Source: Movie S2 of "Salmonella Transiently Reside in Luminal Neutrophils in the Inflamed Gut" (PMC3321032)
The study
The authors use a mouse colitis model (streptomycin-treated mice infected orally with Salmonella Typhimurium) to study how neutrophils in the gut lumen and the bacteria interact.

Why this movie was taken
To look at neutrophils directly in fresh tissue. LysM-gfp+/- mice, whose mature neutrophils express EGFP (green), were infected with wild-type Salmonella for 24 h (caption; the main text says 20 h). The cecum was then explanted, flushed and infected ex vivo with YFP-expressing avirulent Salmonella lacking both type III secretion systems, so that the bacteria cannot actively invade cells. The YFP bacteria are presumably the yellow objects; the caption does not state their colour. DAPI marks DNA (blue) and FM 4-64 marks epithelial membranes (red). Single panel, confocal time-lapse at 37°C; 20 frames, about 59 s apart by the printed clock, for about 18 min 44 s. Scale bar 10 µm. Movie S1 is a companion recording with the same caption.

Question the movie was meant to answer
What do the green cells in the cecal lumen do over time, and how do they relate to the bacteria?

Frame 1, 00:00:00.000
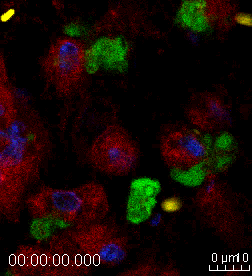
Neutrophils have entered the cecal lumen during an acute *Salmonella* infection and now lie among epithelial cells and freshly added bacteria. In this model, mucosal invasion normally triggers epithelial and macrophage alarm signals that draw neutrophils from the blood across the epithelium, where they can engulf bacteria or release antimicrobial products. Because the added YFP bacteria lack both type III secretion systems, any uptake should mainly reflect the host cell's own phagocytosis rather than forced invasion.

The inflamed epithelium looks disrupted: several FM 4-64-labelled cells are rounded and separated instead of forming a continuous sheet, so they are probably being shed, although one optical section cannot prove it. Their nuclei take up DAPI while most EGFP-filled neutrophil bodies show little; if the dye enters live cells poorly, many epithelial cells are leaky and the neutrophils still have intact membranes.

The neutrophils, roughly 8–11 µm across, have irregular, lobed outlines, suggesting motile cells, and several press against epithelial cells. Three presumed bacteria are visible; one lies about a micron from a brightly EGFP-positive neutrophil, but outside it. No uptake is evident yet. The following frames can test whether this neutrophil crawls, makes contact and engulfs its neighbour.

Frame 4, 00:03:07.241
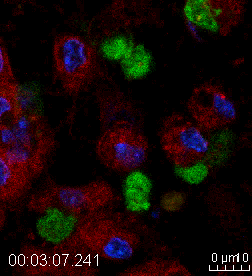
The neutrophils are alive and crawling by reshaping their cytoplasm, while the epithelial cells largely keep their shapes and shift slightly together. The clearest mover lets go of the upper epithelial cell: an EGFP-filled lobe appears on its far side within a minute, joins the body in this plane, then enlarges until two similar lobes share a narrow waist. Cytoplasm is probably flowing into a leading pseudopod, driven by actin assembly in front and myosin contraction behind; two overlapping cells remain possible. The cell advances roughly 4 µm in three minutes relative to the tissue, slow for a neutrophil, a cell type that averages about 8–12 µm/min in guided migration (PMC10309577). Another neutrophil, at the lower left epithelial cell, draws in its tail and rounds up.

The neutrophil beside the bacterium shortens from about 13 to 11 µm and shifts away, widening the gap to about 3.5 µm, so proximity has not led to contact. That bacterium dims and blurs outside the cell, which fits drift out of focus, not uptake or killing.

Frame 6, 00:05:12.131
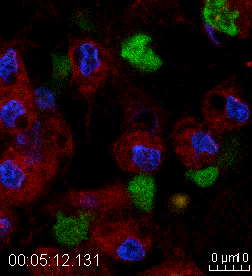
The neutrophils keep remodelling, but mostly hold their ground. The leading mover's two lobes merge as its waist fills, leaving a compact, notched body. This favours one cell over two overlapping ones. Its advance relative to nearby tissue stops and its centre slips back by up to about 2 µm as the front lobe is drawn in, so it probably moves in bursts. The rounded lower-left neutrophil regains short corners against its epithelial neighbour, while the one beneath the right-hand epithelial cell stays docked.

The neutrophil near the bacterium briefly extends a small lobe on that side, then retracts it; the gap reaches roughly 5 µm, with no sustained pursuit. The bacterium sharpens and partly regains brightness, supporting focus drift over killing. In the upper-right neutrophil, a micron-sized yellowish spot travels with the cell. It stands out from the surrounding cytoplasm in the EGFP/YFP signal as well as in the FM 4-64 channel, which fits an earlier-engulfed YFP bacterium somewhat better than an FM 4-64-loaded endosome, although uneven EGFP could mimic it.

Another EGFP-positive cell appears against the upper epithelial cell's flank, by crawling or the focus shift that also sharpens several nuclei.

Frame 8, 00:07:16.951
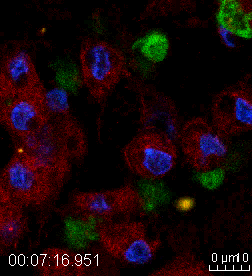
The neutrophils keep changing shape without clear pursuit of the bacterium. The leading mover draws its elongated body into a rounded mass, leaving a thin spur toward the upper epithelial cell and a dim lower portion. It shifts roughly 2–3 µm relative to that cell, consistent with another short burst driven by cortical contraction, part of the cell probably lying out of plane.

The neutrophil beside the bacterium pushes out a narrow pseudopod, bringing its tip within about 2–3 µm, but withdraws it within a minute. Its body then spreads and dims while adjacent epithelium stays sharp, suggesting movement out of plane rather than EGFP loss. No contact is resolved, so this looks like probing rather than capture. The intact target is about 3–4 µm long, which fits a single *Salmonella* preparing to divide (singlets are about 2 µm and doublets 3–4 µm; PMC9325389); focus blur probably accounts for much of its width, though a small clump remains possible.

The flank neutrophil shifts into the gap between epithelial cells, favouring crawling over focus drift alone. Two smaller specks near the epithelium, about 1–1.5 µm, could be bacteria partly out of focus, but they carry relatively more FM 4-64-channel signal than the target, so stained debris is also possible.

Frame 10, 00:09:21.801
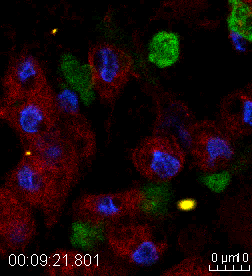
The flank neutrophil becomes the most active cell, stretching to about 13 µm. Its lower lobe reaches some 3 µm further between the upper epithelial cell and its nucleated neighbour, probably as actin pushes cytoplasm into the available space. More of the cell is also entering the focal plane, so some of the gain may be optical, but the steadily lengthening, notched outline supports crawling.

The leading mover instead pulls in its spur and rounds to about 8–9 µm, with almost no advance relative to the tissue: another pause, with no visible sign of death. The neutrophil beneath the right-hand epithelial cell stays docked.

The large bacterial target comes within roughly 1.5–2 µm of its neighbouring neutrophil, but that cell sends out no clear pseudopod. The epithelium drifts about 2 µm while the target barely moves, so the target is probably loose in luminal fluid and the narrowing is passive. A smaller presumed bacterium travels with the epithelium, suggesting attachment. All three brighten, fitting a focus shift; no uptake is seen.

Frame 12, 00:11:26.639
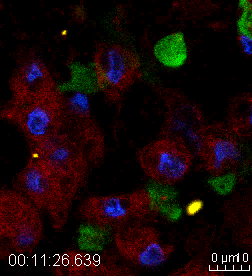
The neutrophil beside the large bacterial target makes its closest approach. Within a minute it shows a compact EGFP-filled lobe on the target's side, at first thinly joined to the body, with its rim less than 1 µm from the target, too close to rule out touching. A minute later the link is broader and the lobe remains, about 1–1.5 µm away. Actin-driven protrusion with cytoplasm flowing in would explain this, though part may be re-entering focus. In the minute of nearest approach the target jumps about 1.4 µm, and over both minutes it turns about 30°. The lobe may have nudged it, but the epithelium drifts a similar distance, so fluid motion or a mucus tether would look alike. The target stays bright and outside, so no uptake is visible.

For that one frame the lobe overlaps a micron-sized DAPI-positive particle. It sits at the same offset from the target, about 5.5 µm, as a particle seen outside this neutrophil in the first minutes, so the lobe may be covering a luminal DNA fragment or a YFP-negative microbe; a nuclear lobe crossing the plane is also possible. A separate reddish spot in the cell is probably an FM 4-64-loaded endosome.

The flank neutrophil withdraws its lower lobe, broadens, and sends a thin spur toward the opposite epithelial cells, turning rather than continuing down the gap. The leading mover raises a hooked lobe that shortens to a corner, without net advance.

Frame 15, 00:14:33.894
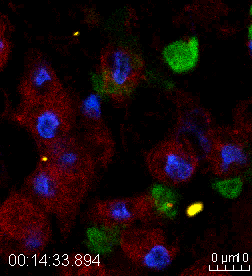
The neutrophil beside the large target ends its approach without capture. Its target-side lobe rounds up and brightens over two minutes, then flattens back into an elongated body, consistent with cytoplasm surging into the protrusion before actin support fails; a focus shift could add to the brightening. The target barely moves while the epithelium drifts almost 2 µm, so any tether is loose. The neutrophil's centre does not ride with the epithelium either, yet the gap widens by about 1 µm to between 2 and 3 µm. The lobe has therefore probably been pulled back, although part of it leaving the plane would look similar.

The reddish spot inside this cell persists and turns orange to yellow, but its FM 4-64-channel signal holds nearly steady while its green component follows the EGFP-rich lobe around it. That fits FM 4-64-labelled membrane overlapped by EGFP better than a phagosome holding a YFP bacterium. Entry was not seen.

The flank neutrophil loses its spur and gathers against the upper epithelial cell, where EGFP overlaps membrane dye; it is probably sliding over or beneath that cell. The leading mover rounds, then raises another short horn, with little net advance.

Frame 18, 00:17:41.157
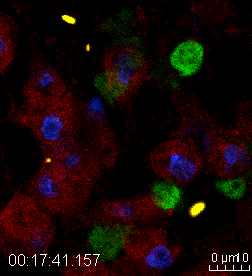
The neutrophil beside the large target turns back to its epithelial neighbour. It spreads, pushes a lobe that overlaps the lower edge of the rounded epithelial cell directly next to it, not the cell that carries the docked neutrophil, then draws it in and becomes compact against that cell. Its net shift relative to that cell is under 1 µm. The gap to the target stays near 3 µm, so the approach is not resumed. Local contact cues or adhesion may outweigh any bacterial attractant, but one cell cannot show this. Its internal spot turns red as the EGFP-filled body moves off, leaving it at the trailing edge with almost no green signal of its own. A YFP bacterium should have stayed yellow, so FM 4-64-labelled membrane overlapped by EGFP is the better reading.

Two presumed bacteria near the upper epithelial cell shift about 4 and 5.5 µm in different directions within the last minute, after the larger one enters focus. Uniform tissue drift cannot explain this; local fluid motion or swimming could. No neutrophil captures either.

The leading mover swaps its horn for a small lobe on the opposite side, without clear net advance. The lower-left neutrophil broadens against its epithelial neighbour, though a focus shift may contribute, since several nuclei dim.

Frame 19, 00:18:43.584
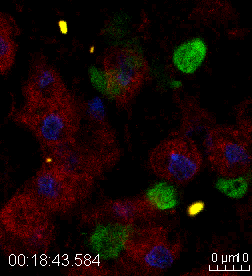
The flank neutrophil, the most active cell over this last minute, turns along the upper epithelial cell. It draws in its lower tail and pushes its outer lobe about 1.5 to 2 µm up the flank, probably by actin-driven protrusion as the rear contracts. Its gap to the small presumed bacterium narrows from roughly 7 to 4 µm, but the bacterium also moves about 1 µm closer, so pursuit is unproven.

The larger bacterium beyond turns by tens of degrees and shifts about 2 µm while the epithelium barely moves, fitting local fluid motion or swimming.

The neutrophil beside the large target slides another 1 µm away along the epithelium. A faint membrane-dye trace now lies outside its trailing edge, so the internal spot may have been overlapping debris or epithelial membrane rather than an endosome. The leading mover reabsorbs its lobe into a smooth oval.

Over nearly 19 minutes, the followed neutrophils stay alive, probing and often epithelium-bound, with no bacterial capture seen in this plane.

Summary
During acute *Salmonella* colitis, neutrophils enter the cecal lumen, where they can meet bacteria among shed, damaged epithelial cells; in fixed tissue from this model, luminal neutrophils and *Salmonella* lie in close contact by 18 h (PMC10337893). Here most neutrophils kept remodelling their cytoplasm for nearly 19 minutes, probably through actin-driven protrusion and myosin contraction, but travelled little. One neutrophil left the upper epithelial cell by about 03:07, then alternated lobes, spurs and rounding, its centre ending about 7 µm from its start relative to that cell. Another crawled between epithelial cells around 07:17–09:22, then turned along the upper cell's flank. A third, beneath the right-hand epithelial cell, remained docked.

The neutrophil beside the large presumed bacterium put out lobes toward it near 04:10, 06:15 and 10:24–11:27, coming within less than 1 µm at 10:24, when the bacterium also shifted and began to turn. The lobe was pulled back by 14:34, and the cell settled against epithelium by 17:41. The bacterium remained outside and bright; its temporary dimming fits focus drift. Tissue drift, about 11–15 µm depending on the cell, explains much of the apparent shared motion.

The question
The movie answers partly. It clearly shows that EGFP-positive neutrophils are live and motile: they change shape between 00:00, 05:12, 09:22, 14:34 and 18:44. They probe locally, pause, and often stay against epithelial cells. Their relation to bacteria is less clear. The best-followed neutrophil repeatedly approached a presumed bacterium but never visibly captured it (00:00, 10:24, 11:27, 14:34, 18:44). A yellowish spot carried inside the upper-right neutrophil, clear at 05:12, stands out in both the yellow-green and red signals and could be a bacterium engulfed earlier. The reddish spot in the best-followed neutrophil lacked its own green signal by 17:41, so it was probably stained membrane or debris. One plane cannot exclude uptake elsewhere, nor show directed pursuit, killing or intracellular survival.

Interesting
1. Epithelial nuclei take up DAPI strongly, while neutrophils show little. Epithelial cells may be leaky or dying while neutrophils remain intact. I am moderately sure of the contrast, less of its cause, since dye access could differ. Adding a membrane-impermeant dye and an apoptosis or pyroptosis reporter would test this.

2. Several neutrophils hold to epithelial cells, and one settles back there after approaching a bacterium (17:41–18:44). Adhesion or damage signals may outweigh bacterial cues. The contact is fairly clear, the preference speculative, because only a few cells are followed and this one had touched that epithelial cell before. Tracking many neutrophils in 3D, with integrin blockade or varied bacterial density, could separate preference from chance.

3. The docked neutrophil contains dark, rounded EGFP-poor areas, faint from about 04:10 and larger over the last minutes, reaching nearly 3 µm² in total by 18:44. They could be vacuoles, phagosomes holding unlabelled material, or nuclear lobes. They persist, so I trust their presence, but not their identity, and a focus change may add to the growth. A live nuclear dye, a phagosome marker and z-stacks could distinguish these.

